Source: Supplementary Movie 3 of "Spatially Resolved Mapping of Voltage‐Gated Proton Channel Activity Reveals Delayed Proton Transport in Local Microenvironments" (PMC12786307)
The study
The authors express Hv1 fused to the ratiometric pH sensor pHluorin in E. coli BL21 (DE3), immobilise the cells between microelectrodes, and image the sensor while applying voltage.

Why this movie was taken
It tests the channel in a hypertonic solution, 100 mM HEPES, pH 7.5, with 20% sucrose. A square wave (0-2.3 V, 0.2 Hz, so 5 s per cycle) is applied continuously. There is one panel. Colour shows the pHluorin fluorescence ratio (405 nm over 488 nm excitation), which depends on local pH. The colour bar runs from white (0) through cyan and blue to near-black (1); the background is also black. The printed label gives the voltage; there is no clock, and the frame interval is not stated. Scale bar 2 µm.

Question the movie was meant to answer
In hypertonic buffer, does the fluorescence ratio change with the applied voltage, and if so how, where and how fast?

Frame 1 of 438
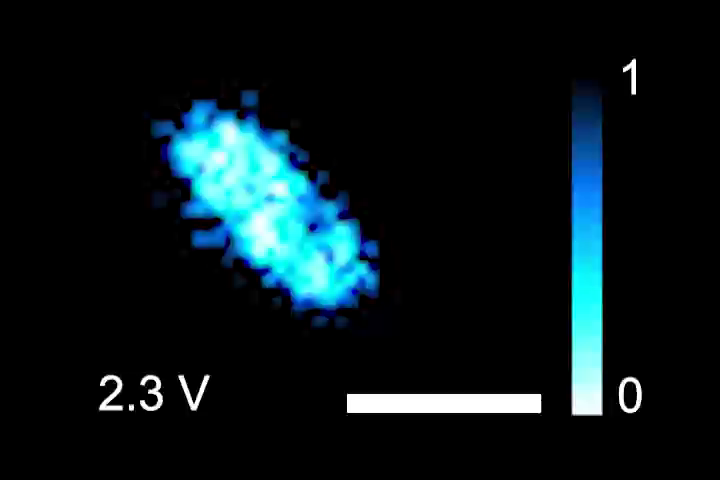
A single rod-shaped *E. coli*, roughly 3 µm long, carries Hv1 fused to pHluorin. Hv1 normally sits in a membrane as a dimer of voltage-sensing domains: depolarisation moves the charged S4 helix outward and opens a proton-selective path, with gating also tuned by the pH difference across the membrane. In bacteria the inner membrane is the likely site, where respiration normally holds the interior negative. Twenty percent sucrose should draw water out of the cytoplasm and may pull that membrane from the wall (plasmolysis), altering its tension and geometry, though no such gap can be resolved here.

The square wave tests whether the field can drive proton movement under this osmotic stress. In ratiometric pHluorin, a lower 405/488 ratio generally reports more acidic surroundings.

At 2.3 V, the sensor reads low, about 0.1-0.4, through most of the cell body, with patches of still lower ratio and higher values along the margin. The patchiness and ragged rim may be largely photon noise, since ratios are unreliable where signal is weak, so they are not yet evidence of local pH domains. Without a 0 V frame, the low ratio cannot be credited to Hv1; resting pH or electrode reactions could contribute.

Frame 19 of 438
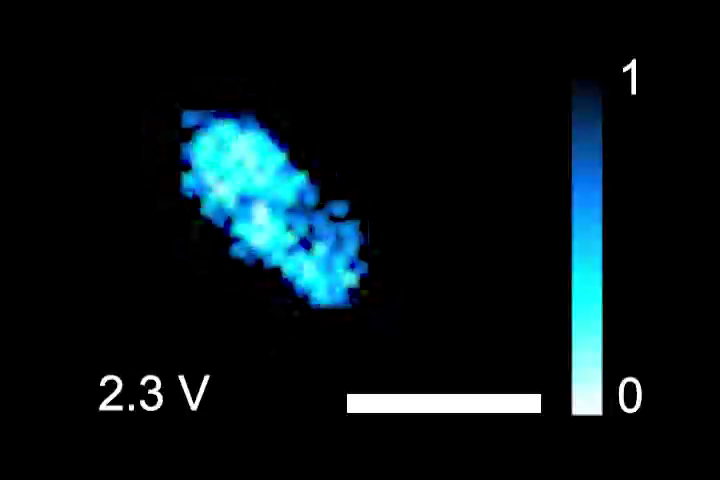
While the field stays at 2.3 V, the sensor's surroundings become less acidic over most of the cell. The typical ratio climbs from about 0.2 to 0.35 in the wider half and from about 0.4 to 0.55 in the narrower half, and the lowest-ratio patches present at first have mostly gone. The climb is uneven, but for the cell as a whole it is several times the frame-to-frame scatter. It could reflect protons leaving the sensor's compartment through open Hv1, or HEPES and the cell's own buffers absorbing an earlier acid load. Bleaching that removes the 488 nm-excited signal faster would also raise the ratio.

One flank of the narrower half reads higher throughout and repeatedly loses signal, partly recovering and then fading again. Because this stays in the same place, the patchiness is probably not all random noise, as I first leaned towards. That flank may simply hold less Hv1-pHluorin, or plasmolysis may have drawn the membrane away there, but the ratio alone cannot distinguish these. The apparent narrowing is probably lost signal, not shrinkage. With no 0 V phase yet, voltage dependence remains untested.

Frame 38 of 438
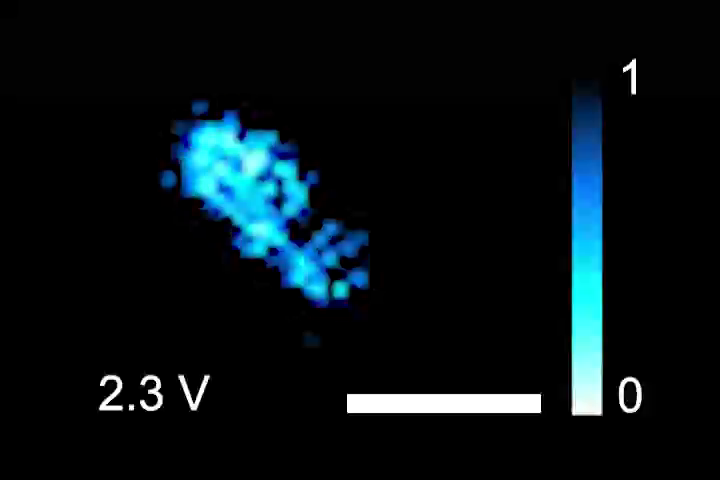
The cell goes on becoming less acidic around the sensor while the voltage stays on. The wider half moves from about 0.35 to 0.5 and the narrower half from about 0.55 to 0.7, continuing the earlier climb at a similar pace, although single frames swing back. If Hv1 is open, this is the direction expected of protons leaving the cytoplasm, slowed by cytoplasmic buffers. Alkali made at a nearby cathode, or bleaching that favours the 405 nm-excited signal, would push the ratio the same way.

The readable signal also thins as the ratio climbs. Gaps first break up the narrower half and later open in the wider half too. Ratios near 1 are drawn almost black, so some gaps may be the most alkaline places; others may simply be signal too weak to give a ratio. That both halves are affected argues against a membrane pulled away at one flank as the only cause.

If the square wave spends equal time at each level, this whole stretch probably fits within 2.5 s, and the 0 V comparison is still missing.

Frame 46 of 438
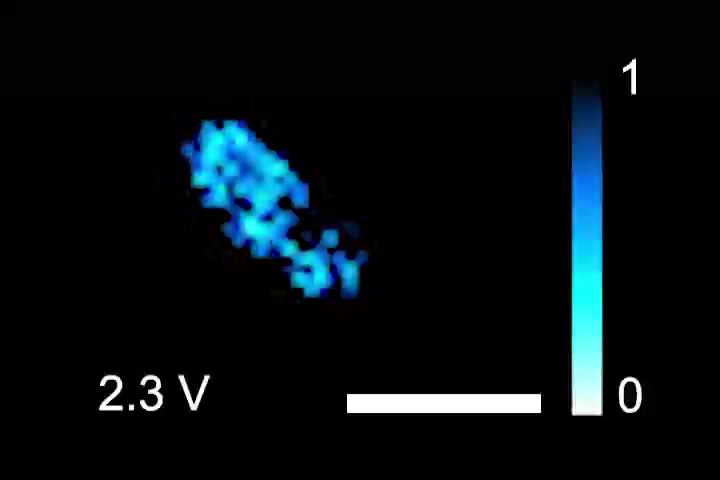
The cell has not settled: the sensor's surroundings keep moving away from acid under the held 2.3 V. The wider half rises from about 0.5 to 0.6 over these few frames, and its lowest patches have gone by the end. A modest, sustained loss of protons through open Hv1, resisted by buffers, would give such a steady creep. So would slowly accumulating electrode alkali.

The narrower half adds little to the case. It briefly fills in at about 0.6-0.7 before breaking up again, so its signal loss is not one-way, and bleaching alone cannot explain that recovery. Readings hovering near the display ceiling or the detection limit are likelier.

A patch near mid-cell reads lower than the rest of the wider half in every frame here. That persistence points to a fixed local difference, more plausibly in sensor abundance than in pH, because protons should spread through so small a cell quickly. Voltage dependence remains untested.

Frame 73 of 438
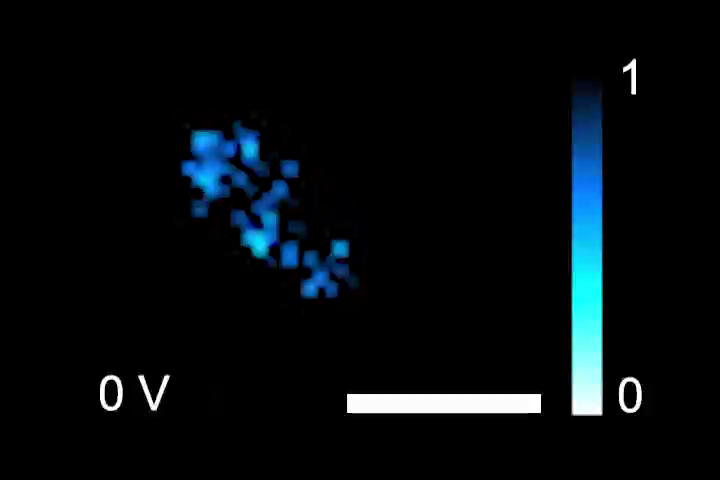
Through the rest of the pulse the sensor's surroundings go on becoming less acidic in both halves of the cell, and the first frame at 0 V simply continues that course. The surviving signal climbs from about 0.6 to above 0.7 in the wider half and from about 0.7 to 0.8 in the narrower half. The readable part of the cell shrinks to about half, with gaps opening most in the narrower half.

The change built up over the whole 72-frame pulse, so removal of the field did not cause it. It fits depolarised Hv1 letting protons out while cytoplasmic buffers slow the shift. Cathode-made alkali or unequal bleaching would give the same direction. Ratios near 1 vanish into the background, so the gaps could be the most alkaline places as well as lost signal.

The low patch near mid-cell keeps returning, but it too drifts upward, so a fixed local offset rides on a change shared by the cell. The 0 V phase now offers the first real test: efflux through a voltage-gated channel should stop.

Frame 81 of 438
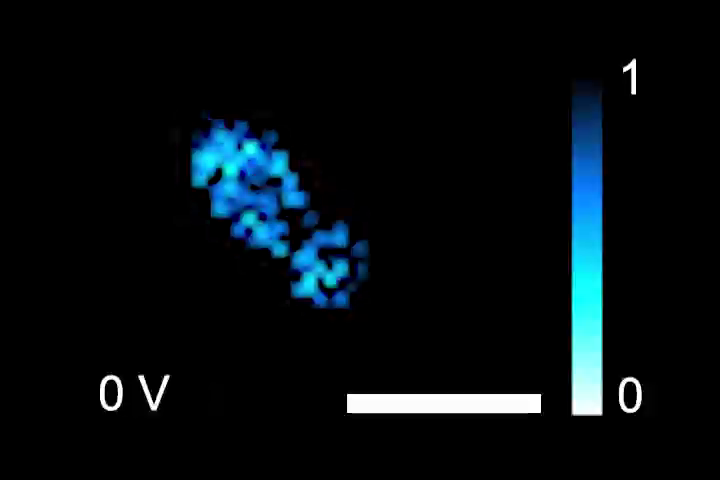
With the field removed, the cell stops becoming less acidic and then starts to turn back. The extreme spans the first five or six frames at 0 V (about 0.2 s if voltage phases are equal), when surviving signal reads mostly about 0.7-0.8 and the narrower half almost disappears. By the end both halves have filled in, covering about 70% of the cell rather than about half, and typical readings are nearer 0.6-0.7.

A halt followed by reversal is what the efflux idea predicts in part. If S4 returns inward and Hv1 shuts, protons stop leaving, and passive leak and metabolic acid can then lower the pH again. Closure alone would not acidify the cell. Electrode alkali diffusing away or being neutralised by HEPES would look similar, and only the last frames show the turn clearly. Refilling does argue against irreversible bleaching as the main cause of the gaps.

The lower-ratio patch near mid-cell persists at 0 V, which suggests sensor abundance or another fixed local difference rather than field-driven proton flow.

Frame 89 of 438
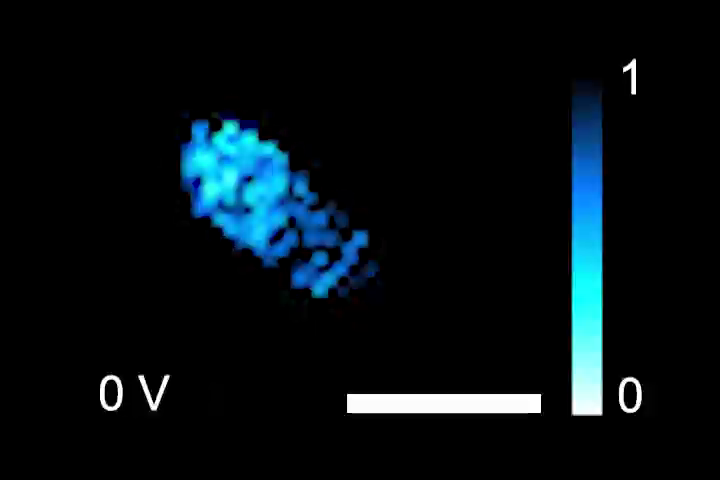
With the field still off, the wider half of the cell continues back toward a more acidic reading. It goes from about 0.7 to 0.6 and fills in almost completely by the end, though with reversals on the way. The ratios now overlap those reached late in the 2.3 V phase. Hv1 closure would stop protons leaving but would not by itself bring them back. Passive proton leak, metabolic acid or slow re-equilibration with the pH 7.5 buffer could.

The narrower half follows less clearly: it stays sparse at about 0.7-0.8, apart from a brief lower reading near its pole. Protons, even slowed by mobile buffers, should spread through a 3 µm cell in well under a second, so a lasting cytoplasmic pH difference between the halves is unlikely. Uneven sensor abundance or focus, biasing ratios near the display ceiling or threshold, is more plausible.

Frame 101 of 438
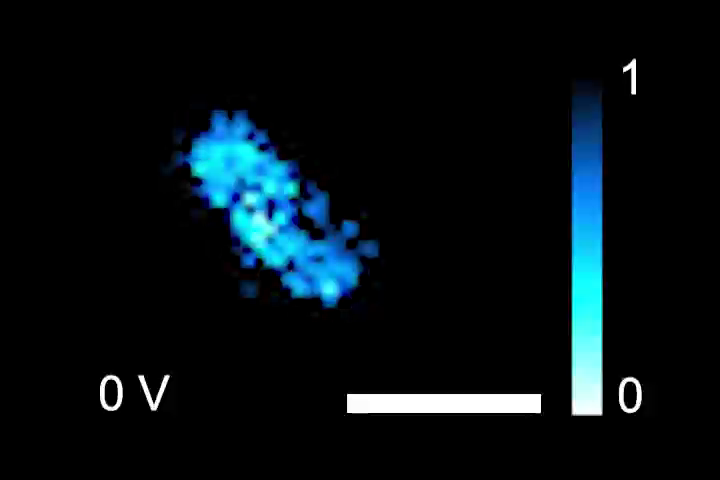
The cell is still becoming more acidic around the sensor with the field off, and the narrower half now joins in. The wider half drops early to about 0.55 and then wavers. The narrower half fills in more steadily, from about 0.75 to 0.65, and recovers most of its missing signal. My statement that the narrower half follows less clearly was therefore premature: a shared recovery fits a whole-cell pH change, with a fixed offset between the halves.

One full sequence is now visible: ratios were low early at 2.3 V, rose through the pulse, peaked around the switch and are falling at 0 V. If Hv1 opened under depolarisation, it could have let protons out, and once it closed, leak and metabolism could be restoring acidity. Slow electrode chemistry could also fit, and one cycle cannot decide.

The mid-cell patch reads about 0.1-0.3 at the end. That extreme is a single frame, but the patch lies below the rest of the wider half throughout, so the place itself is not noise.

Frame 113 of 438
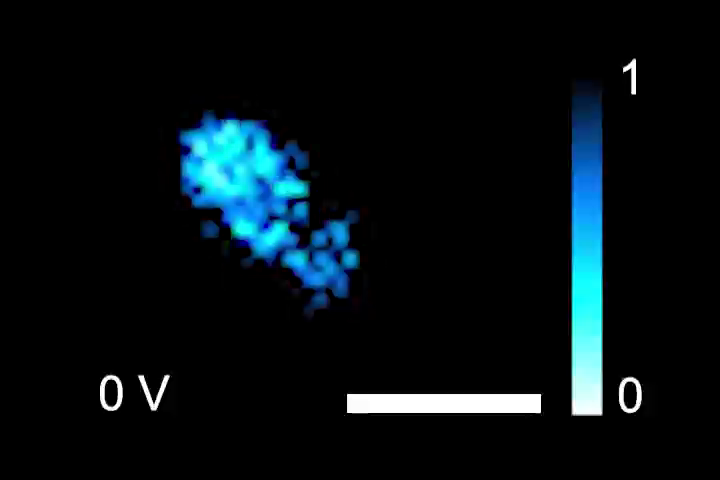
With the field off, the wider half of the cell drifts a little further toward acid, reading mostly about 0.4-0.65 by the end. That is close to values about halfway through the 2.3 V phase, not yet as low as at its start, so a mid-range ratio does not require applied voltage. This fits the idea that protons left through open Hv1 under the field and that leak and metabolism are restoring acidity, still incompletely. On that reading, the low ratios at the start of the first pulse may have been the cell's resting state, and the next pulse should start low and rise.

The narrower half keeps its gain on average but does not add to it. It fills in twice and thins again, ending sparse at about 0.7. Such reversals suggest readings close to the display ceiling or threshold, not real swings in proton flow.

The most extreme low readings hop between the poles, mid-cell and the narrower half, and are probably noise. The mid-cell patch as a whole stays lower than its surroundings in every frame, so it remains a fixed local difference.

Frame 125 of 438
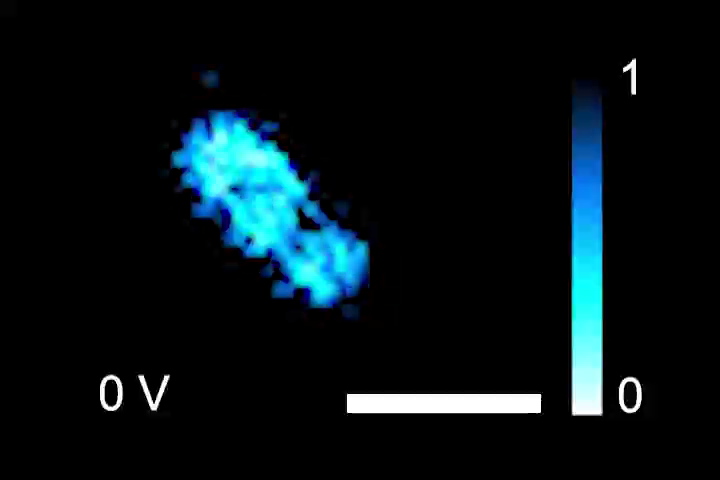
With the field still off, the whole cell settles further toward the acidic side. By the end the wider half reads about 0.3-0.55 and the narrower half about 0.5-0.7, forming a nearly continuous rod for the first time since early in the pulse. The course is not smooth: the narrower half thins and the wider half briefly rises before both fall again.

Recovery in both halves argues against irreversible bleaching. Gaps closing as ratios fall would fit some of them having been high-ratio places drawn nearly black, though refocusing could do the same.

The turn back toward acid began soon after the field went off and has run for about 45 frames, roughly 1.6 s if a voltage phase lasts 2.5 s. Hv1 closure in other preparations usually takes tens to hundreds of milliseconds, so slow acid return by leak or metabolism after closure is plausible. The next pulse must test it.

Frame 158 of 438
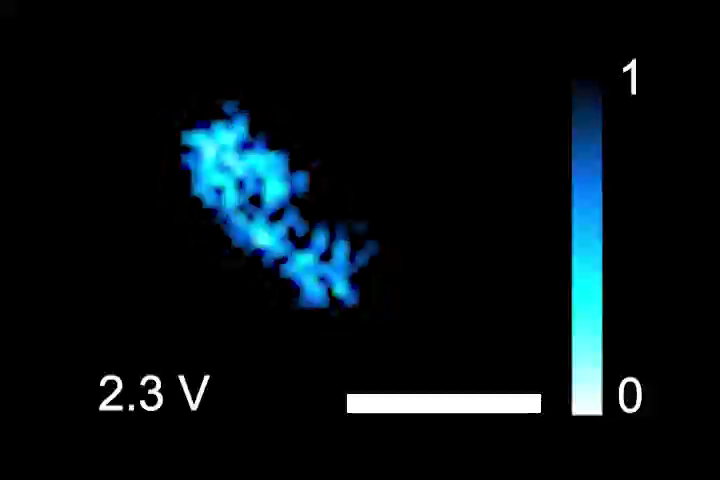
The second pulse starts as the efflux idea predicted: the cell is still acidic when the field returns, then begins to become less so. Through the rest of the 0 V phase the wider half stays near 0.3-0.6, with patches down to about 0.1-0.2, and it has not changed over roughly the first eight frames at 2.3 V. The narrower half is fullest here, at about 0.4-0.6. In the last few frames the whole rod rises slightly, to about 0.45-0.7, and gaps open.

Each voltage phase lasts about 72 frames, so if a phase is 2.5 s a frame is about 35 ms and the rise starts perhaps 0.3 s after the switch. Hv1 opening in other preparations can be that slow, and buffering would delay the pH change further. Depolarisation could thus be letting protons out down their electrochemical gradient.

The first pulse also rose from a low start, so the same direction now appears twice. The new rise still rests on a few frames within past flicker. Alkali from a nearby cathode or defocus could mimic it.

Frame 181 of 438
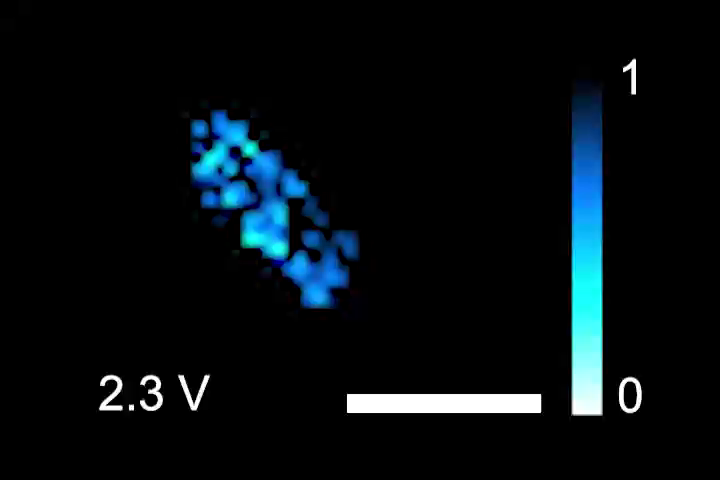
With the field held on, the sensor's surroundings become less acidic in both halves of the cell. The small rise I reported at the end of the last note wavers for a few frames and then continues. Typical readings climb from about 0.55 to 0.65-0.7 in the wider half and from about 0.65 to 0.75 in the narrower half, and gaps spread until about 70% of the cell is still readable.

This climb takes about 23 frames, roughly 0.8 s, and follows the same low-to-high course as the first pulse. That modestly strengthens the efflux idea: depolarised Hv1 could be letting protons out while cytoplasmic buffers slow the pH change. Electrode-made alkali could build up just as gradually, and defocus or weak signal could produce some of the gaps.

The mid-cell patch still reads lower than its surroundings in every frame, about 0.3-0.4 in places, while rising with the rest of the cell. That favours uneven sensor signal over a separate pH domain.

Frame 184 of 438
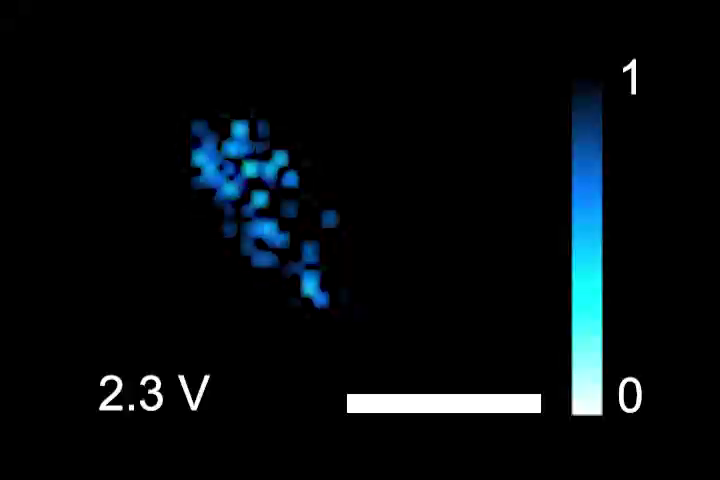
While the field stays on, the sensor's surroundings move slightly further from acid. The surviving signal ends at about 0.7-0.8, and gaps widen through mid-cell and most of the narrower half, leaving about half of the cell readable. This extends the slow climb of the second pulse and is what continued proton efflux through open Hv1 would give, with buffers slowing the change. Cathode-made alkali would give the same direction.

The step itself is weak evidence for any sudden event. It covers only about 0.1 s on my frame-time estimate, and the first two frames are identical, so it holds three independent readings. The drop in readable area is larger than usual flicker, but too brief to separate from it. The scattered gaps could be ratios near 1 or sensor signal below threshold.

The mid-cell patch rises in the last frame along with everything else, but on average it still reads below the rest of the wider half, so it remains a likely site of uneven sensor signal.

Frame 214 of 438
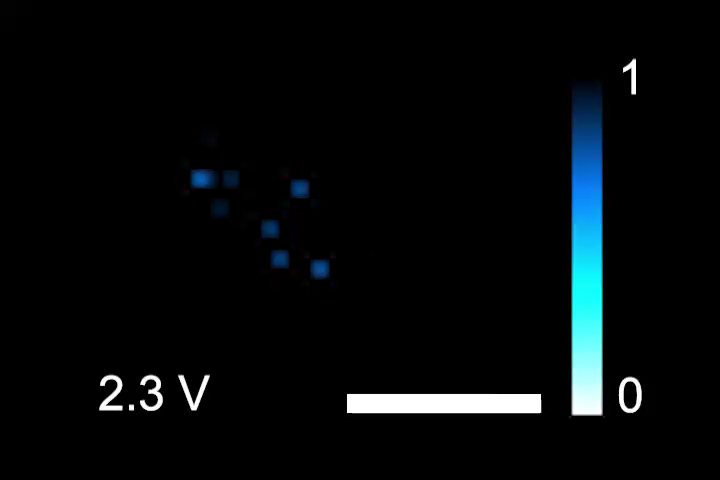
Through the rest of the second pulse the sensor's surroundings become markedly less acidic along the whole cell. Both halves empty unevenly until a few isolated spots remain at about 0.8-0.85, up from about 0.7-0.8. Because the survivors rise as the gaps spread, many gaps are probably ratios near 1. Alkalinity also dims pHluorin's 488 nm-excited signal, so thresholding could add to the loss.

The emptying is less a late surge than the end of a steady trend. From about 25 frames after the field returned, the readable part of the cell has shrunk at a nearly constant average rate, from about 80% to under 10% over some 40 frames (roughly 1.4 s). The display has a ceiling, so a smooth rise in pH can make much of the cell vanish once typical ratios approach it.

A gradual rise suits proton efflux through depolarised Hv1 working against cytoplasmic buffer, and equally cathode-made alkali building up around the cell. This pulse ends far less acidic than the first, so bleaching, defocus or field damage may contribute. Recovery at 0 V would argue against permanent loss, though it would not by itself identify Hv1.

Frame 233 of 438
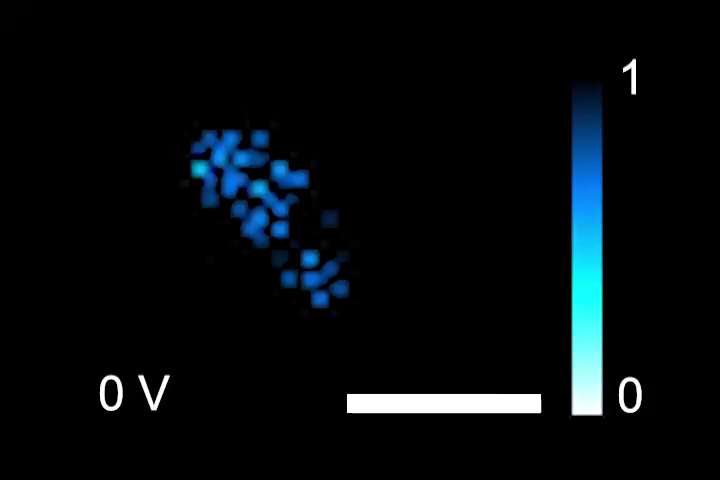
Once the second pulse ends, the sensor's surroundings turn back toward acid in both halves of the cell. The alkaline extreme spans the switch and lasts about five frames into 0 V (nearly 0.2 s), with only a few spots left at about 0.8-0.9. The rod then reappears within a few frames, and about 15 frames after the switch (0.5 s) nearly half of the cell is readable again, mostly at 0.7-0.8, with isolated lower spots. Such recovery argues against bleaching or lasting damage as the main cause of the loss. A second turnaround just after the field is removed makes voltage dependence more convincing.

If Hv1 had let protons out, closure alone would only stop the efflux; acid must also return. Leak and metabolism could supply it, but the fast start suggests another possibility: as the interior becomes negative again, protons may re-enter briefly through channels not yet shut, like the inward tail currents recorded from Hv1 elsewhere. HEPES neutralising cathode-made alkali, or a field-induced focus shift relaxing, could also reverse this way.

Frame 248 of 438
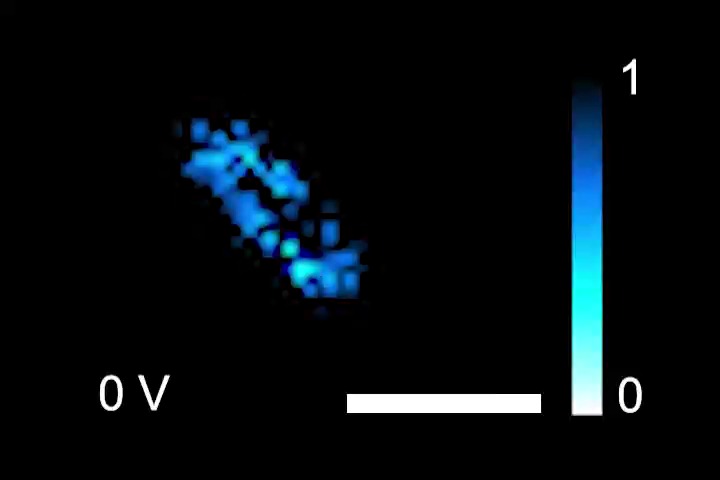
The cell keeps turning acid after the second pulse, but the fast rebound has given way to a slower recovery. The wider half fills in within a couple of frames and then wavers with no clear trend, while the narrower half recovers unevenly but progressively, its readable part growing from about a quarter to a half. By then most signal reads about 0.6-0.75, with patches near 0.4 that move between frames and are probably noise.

About 30 frames at 0 V (roughly 1 s on my estimate) is long for the Hv1 tail currents I suggested, which in many preparations fade within tens to hundreds of milliseconds. They could at most explain the early rebound. Proton leak and metabolic acid working against cytoplasmic buffer suit the slower part, as would electrode-made alkali diffusing away or being neutralised by HEPES.

At a similar delay after the first pulse the wider half already read mostly about 0.45-0.7 and was nearly filled. The lag now fits recovery from a larger alkaline shift, though bleaching or focus drift could add to it.

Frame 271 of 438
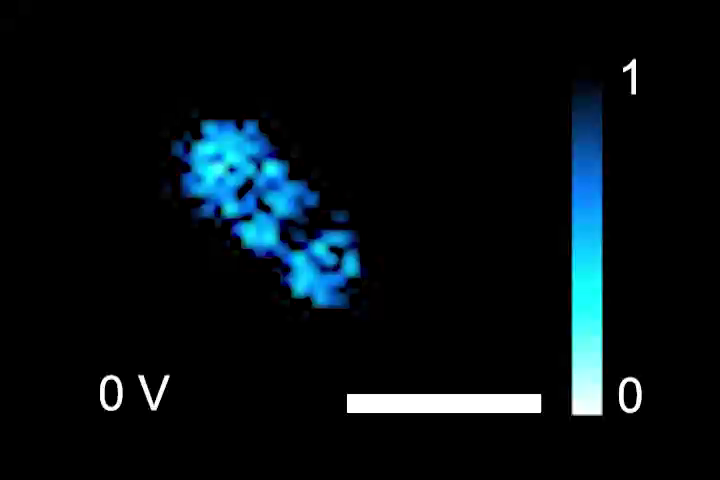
The cell continues to turn acid with the field off, repeating in outline its recovery after the first pulse. The wider half refills early to about 0.5-0.75, thins again, and by the end covers most of its outline at about 0.55-0.7, with patches near 0.3-0.4. The narrower half wavers too but ends fuller, at about 0.55-0.75. The trend is clear only across the whole stretch.

About 53 frames after the switch (perhaps 1.8 s), this is too slow for Hv1 gating alone. If protons left during the pulse, leak and metabolism could be refilling the cytoplasmic buffers while Hv1 stays closed. I suggested HEPES neutralisation for the slow phase, but that reaction is fast; diffusion of electrode-altered buffer would more plausibly set such a pace.

The wider half still reads higher than the 0.3-0.55 seen at a similar delay after the first pulse. Recovery is probably incomplete, though focus drift or bleaching could leave the same offset. The low-ratio patch near mid-cell is again in its usual place, as uneven sensor signal there would predict.

